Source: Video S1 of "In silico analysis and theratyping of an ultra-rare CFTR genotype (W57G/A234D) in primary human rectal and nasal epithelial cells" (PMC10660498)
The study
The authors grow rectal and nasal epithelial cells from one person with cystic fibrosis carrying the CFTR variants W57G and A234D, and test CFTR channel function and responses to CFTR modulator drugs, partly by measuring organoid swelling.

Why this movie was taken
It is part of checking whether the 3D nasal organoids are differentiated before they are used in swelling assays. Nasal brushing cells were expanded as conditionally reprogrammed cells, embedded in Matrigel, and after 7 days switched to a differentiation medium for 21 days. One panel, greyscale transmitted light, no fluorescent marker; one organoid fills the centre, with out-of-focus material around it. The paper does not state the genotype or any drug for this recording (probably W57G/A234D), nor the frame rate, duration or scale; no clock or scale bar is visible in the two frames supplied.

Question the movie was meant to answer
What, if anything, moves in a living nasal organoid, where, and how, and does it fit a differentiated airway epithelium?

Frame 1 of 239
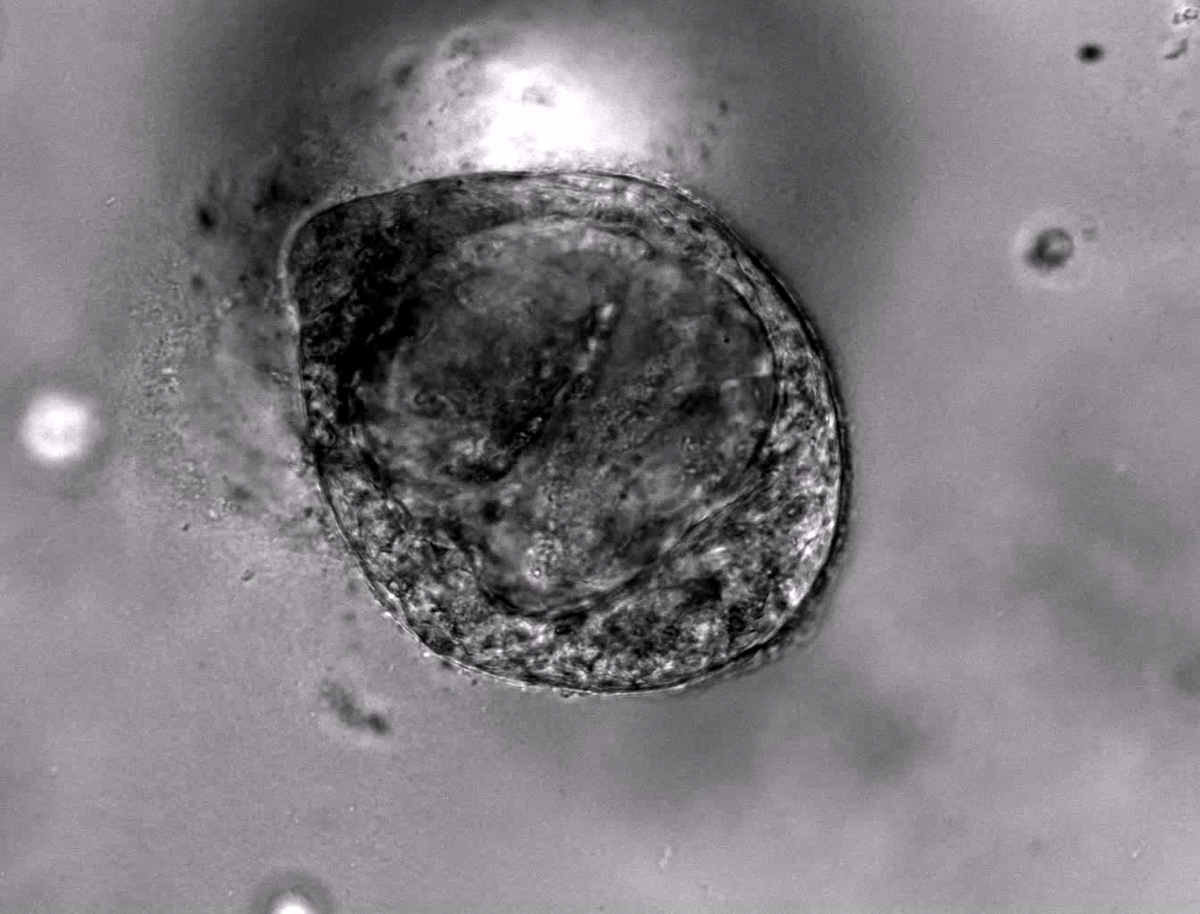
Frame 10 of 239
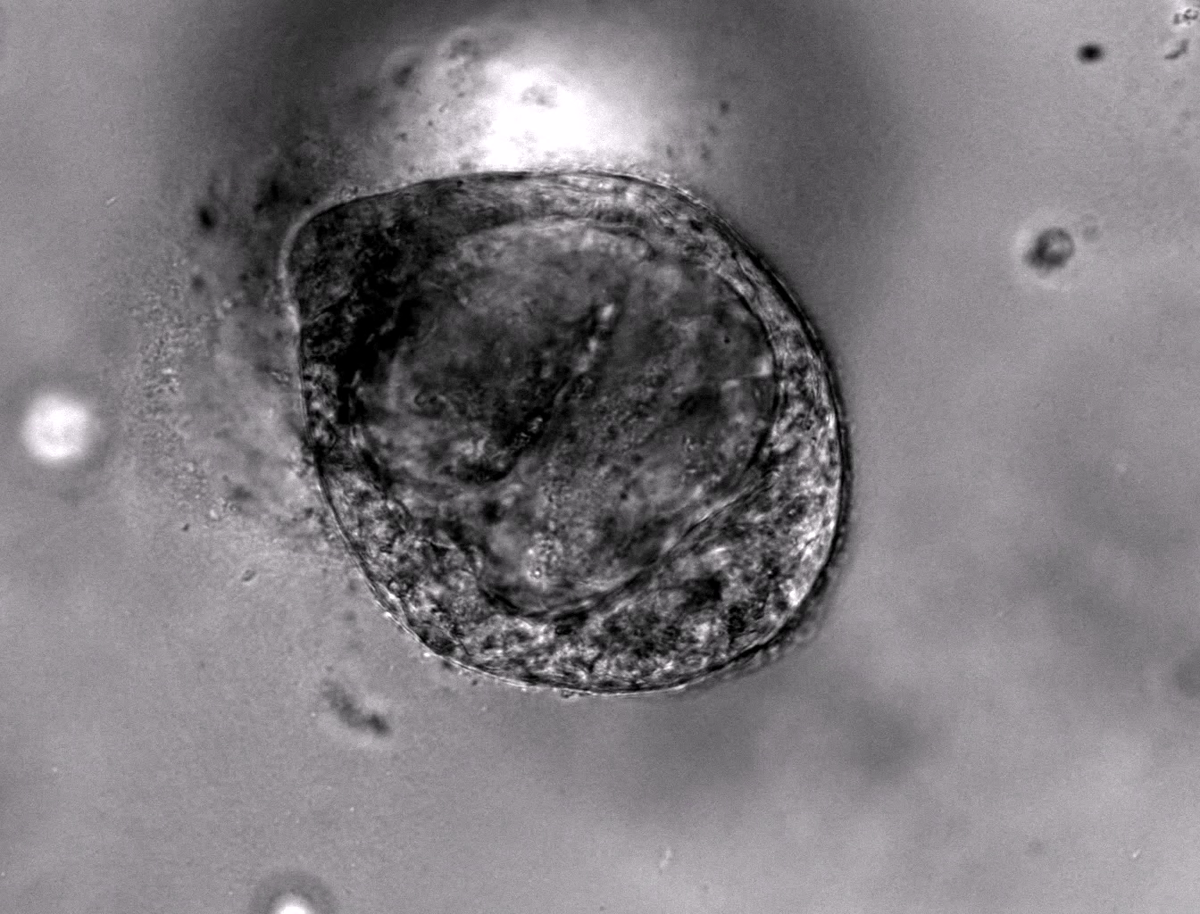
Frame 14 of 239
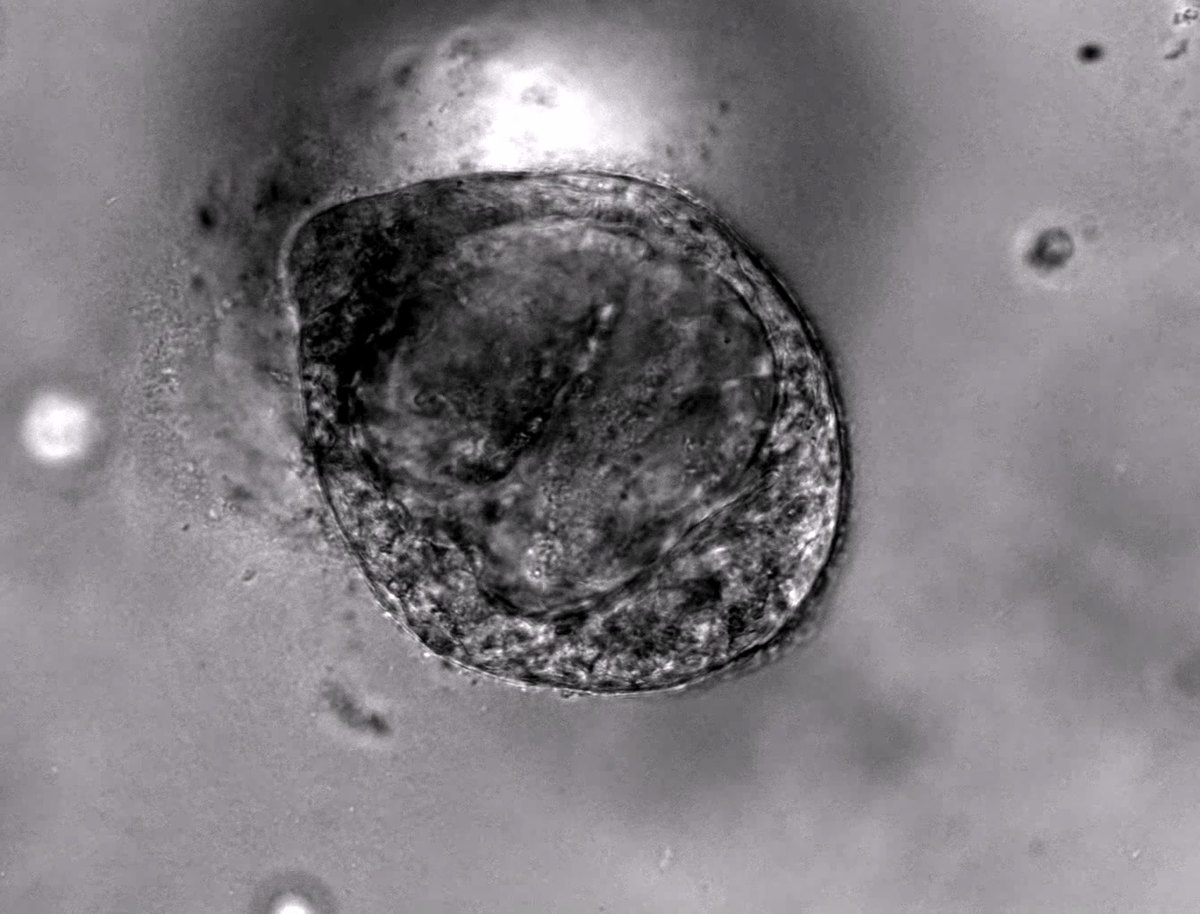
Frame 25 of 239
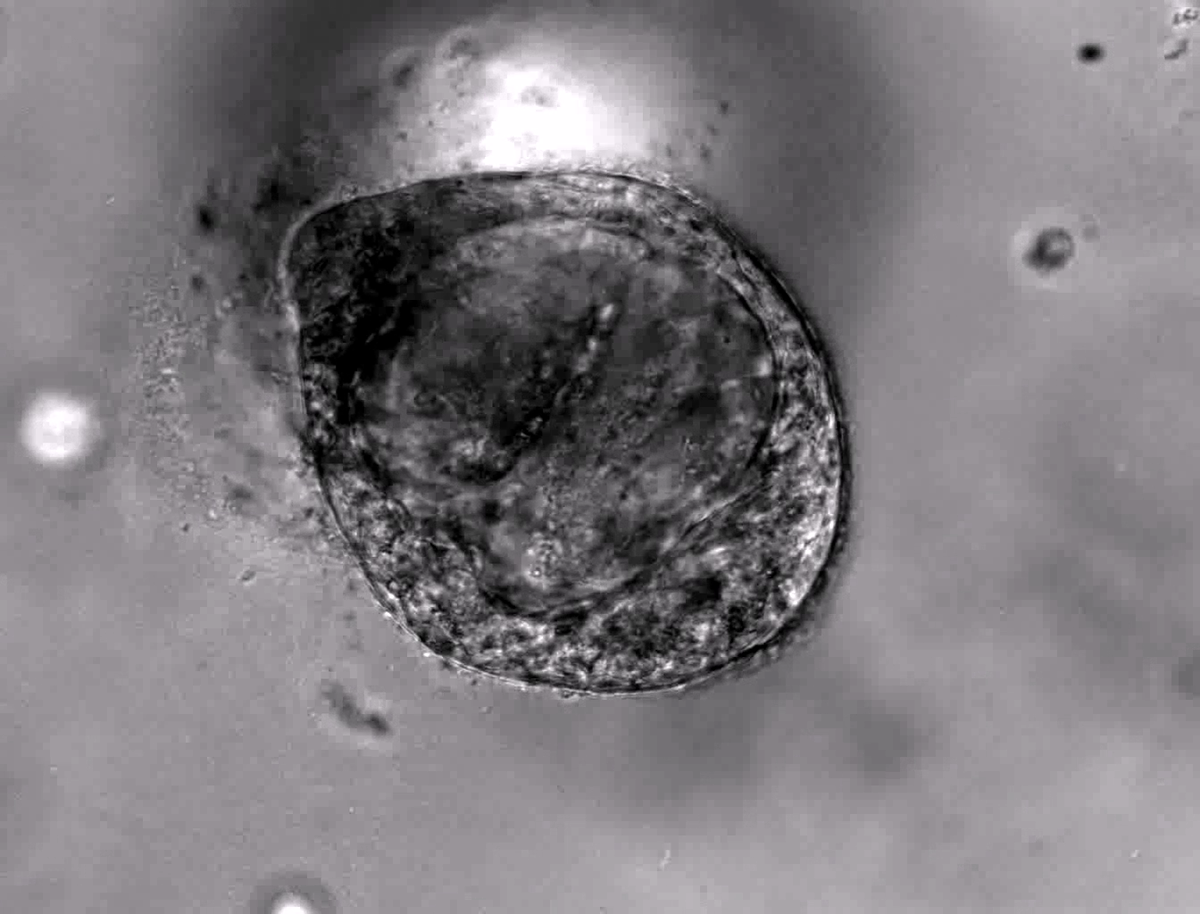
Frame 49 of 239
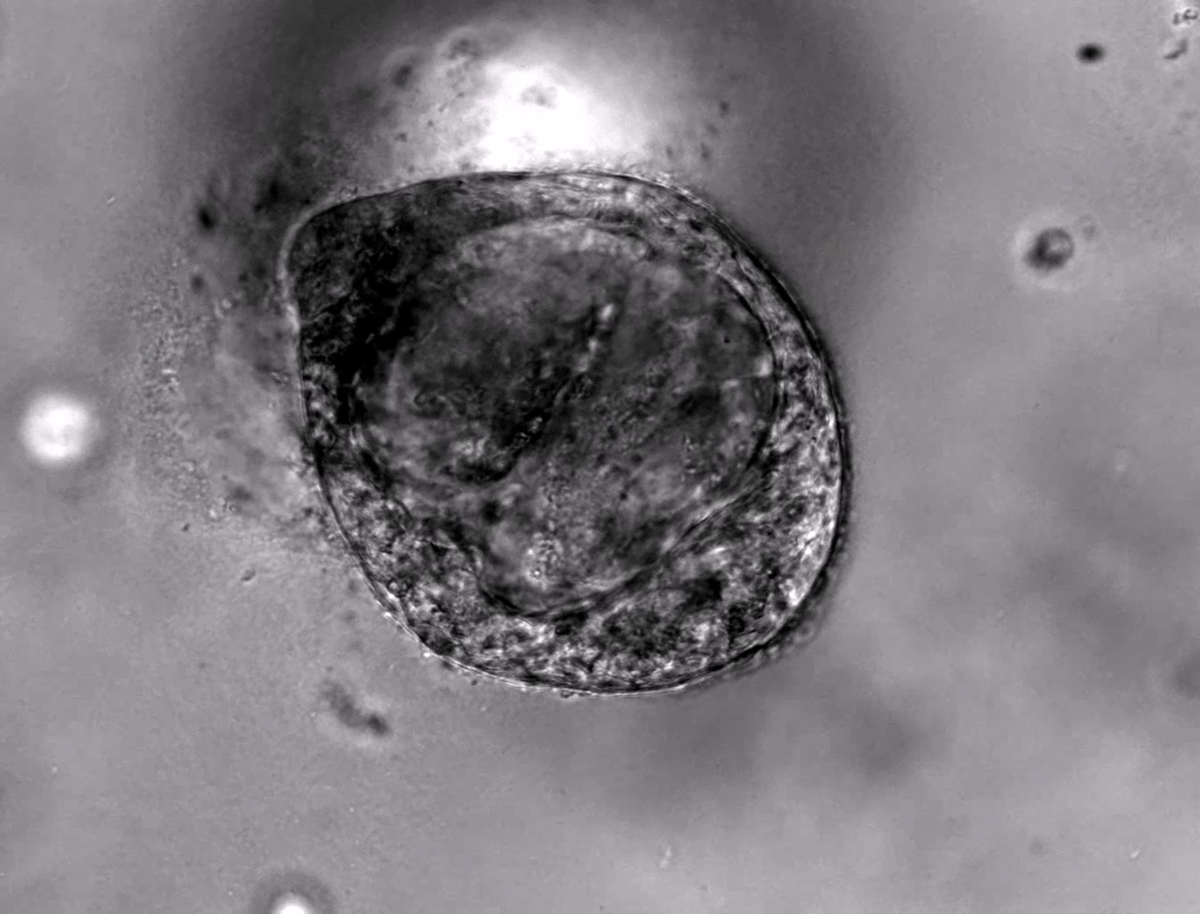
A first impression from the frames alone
Sustained ciliary-type beat with no visible transport of luminal contents. Frames: discrete luminal-border spots flicker in every interval and between consecutive pairs (69-70, 219-220, 229-230), while the streak, its bright bead, the granule cluster and a tiny dark granule close to a beating patch return to the same places after each video refresh. Established: nasal organoids with beating cilia can circulate luminal fluid and mucus, and poor CFTR-dependent hydration makes mucus viscous. Inference: beating is uncoupled from transport, through gelled mucus, too few or poorly aligned ciliated cells, or because the visible contents are wall or cells outside the midplane. If the first holds, a swelling assay would miss a defect that this kind of movie could report: transport per beat.

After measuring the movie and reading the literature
Nasal organoid cilia beat while lumen looks still
In this one nasal organoid, 8 of 11 flickering patches lie close to the inner surface and keep steady frequencies like beating cilia, while everything visible across the cavity stays in place, but the film cannot show whether those still structures are stuck mucus or simply cell layers above and below the cavity.

What would decide this case is missing: no depth stack, mucus stain, luminal tracer, non-CF control or frame rate, and one organoid only. The beating and the stillness are both there; a failure of transport is untested.

The census finds 11 flickering patches, each with a narrow frequency line that lasts the clip (0.30-0.50 cycles per frame). Eight of 11 lie within 30 pixels of the inner border, an area that takes up a third of the organoid; two lie well inside the thick wall in projection. The strongest two, on the right and lower-right border, are far above shuffled data and empty background; the shuffled data still give one blob, so some weak patches may be false. Refresh duplicates were excluded. A separate sideways shake is shared by debris outside and absent from a camera-fixed spot, so it is mechanical. Steady, local flicker along the lumen fits motile cilia, and sister organoids in Figure S3 have tubulin clusters there. That the patches are cilia is inferred, since nothing is labelled here. Rates cannot be given in Hz.

All five named structures in the lumen drift with the wall. With drift removed, the median lumen displacement is 0.02 pixel and rotation 0.0005 radian; single patches reach 0.67 pixel in the lumen and 0.63 in the wall. Areas just inside each patch move at most 0.65 pixel. No moving particle appears in 23 refresh frames. That search finds granules about as dark as the one present only when they move 5 pixels or more per refresh, and misses half-contrast ones altogether; slow movement of the visible structures is covered by the displacement test, but faint tracers are covered by neither. Still structures therefore do not mean still fluid.

Nor is it known that the visible structures are in the lumen. In transmitted light, cell layers above and below the focal plane would look like this and would stay put. I put that at about 60%, and anchored mucus, which mucin 5B staining allows, at about 25%.

The source paper reports the beating as evidence of differentiation and, in the passages read, says nothing on transport. The nearest published case is a CF nasal organoid with beating cilia and accumulated mucus (PMC9351388); another paper shows circulating luminal mucus and proposes transport speed as a possible readout (PMC7349680). What is left as new is a frequency map and a displacement bound for one clip. Observation confirmed; uncoupling undecided; low interest.

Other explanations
1. Anchored or gelled mucus that beating cannot move. About 25%. For: probable CF cells, mucin 5B in sister organoids, beaded streak, no displacement. Against: nothing identifies the material as luminal; no wobble of contents at patch frequency spreading beyond about 20 px of the two strongest patches, although stiff mucus might show none.
2. Fluid circulates but carries nothing visible. Not excluded, compatible with the main explanation; no positive evidence. Contrast-10 tracers are undetectable.
3. Too few or poorly aligned ciliated cells to drive flow. Not excluded. 11 patches in one plane with about nine different frequencies are not synchronised overall; beat direction is unresolved.
4. Flicker is compression or vibration. Under 3% for A and B; higher for the weakest patches, since the null gives 1 blob.

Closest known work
Nearest: PMC9351388 (passages read). Video 3 is a CF nasal-airway organoid 'showing beating cilia at the luminal side of the structure and accumulated mucus'. Same: CF nasal organoid, luminal beating, retained material. Differs: made from air-liquid monolayers; passages read give no transport measurement; video not watched. Left as new here: a per-patch frequency map and a displacement bound in one clip, no new biology.
PMC7349680 (passages read): CF and non-CF nasal organoids, beat frequency readily measured; videos show luminal fluid and mucus moving in a circle (the stills labelled non-CF); mucus viscosity and transport speed proposed as possible readouts. Differs: contents move; videos not watched.
PMC12538740 (passages read): lower beat frequency in CF air-liquid cultures, partly rescued by modulators. Differs: flat cultures, frequency only.
PMC8647008 (passages read): patches of ciliated cells in PCD airway organoids; no luminal transport passage returned.
PMC9060506 (abstract only, not opened): elastic mucus strands hinder clearance in CF pigs. Differs: living airway with tracked disks.

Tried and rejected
Plain pixel variance: dominated by textured wall and drift, replaced by gradient-matched scores and spectra. Organoid rocking at 0.429 cycles/frame driven by cilia: rejected, debris shakes in phase. Frequency locking of remote patches: two pairs, 0.403 and 0.411, agree to about 0.0005 cycles/frame, and the first pair's phase difference stays between -2.0 and -2.9 rad over six windows; coincidence among 11 patches, optical ghost or aliasing cannot be excluded, so no claim. Particle search as sole proof of no transport: rejected, because it misses slow and faint tracers. First script failed on a missing module; PMC6376275 could not be opened.

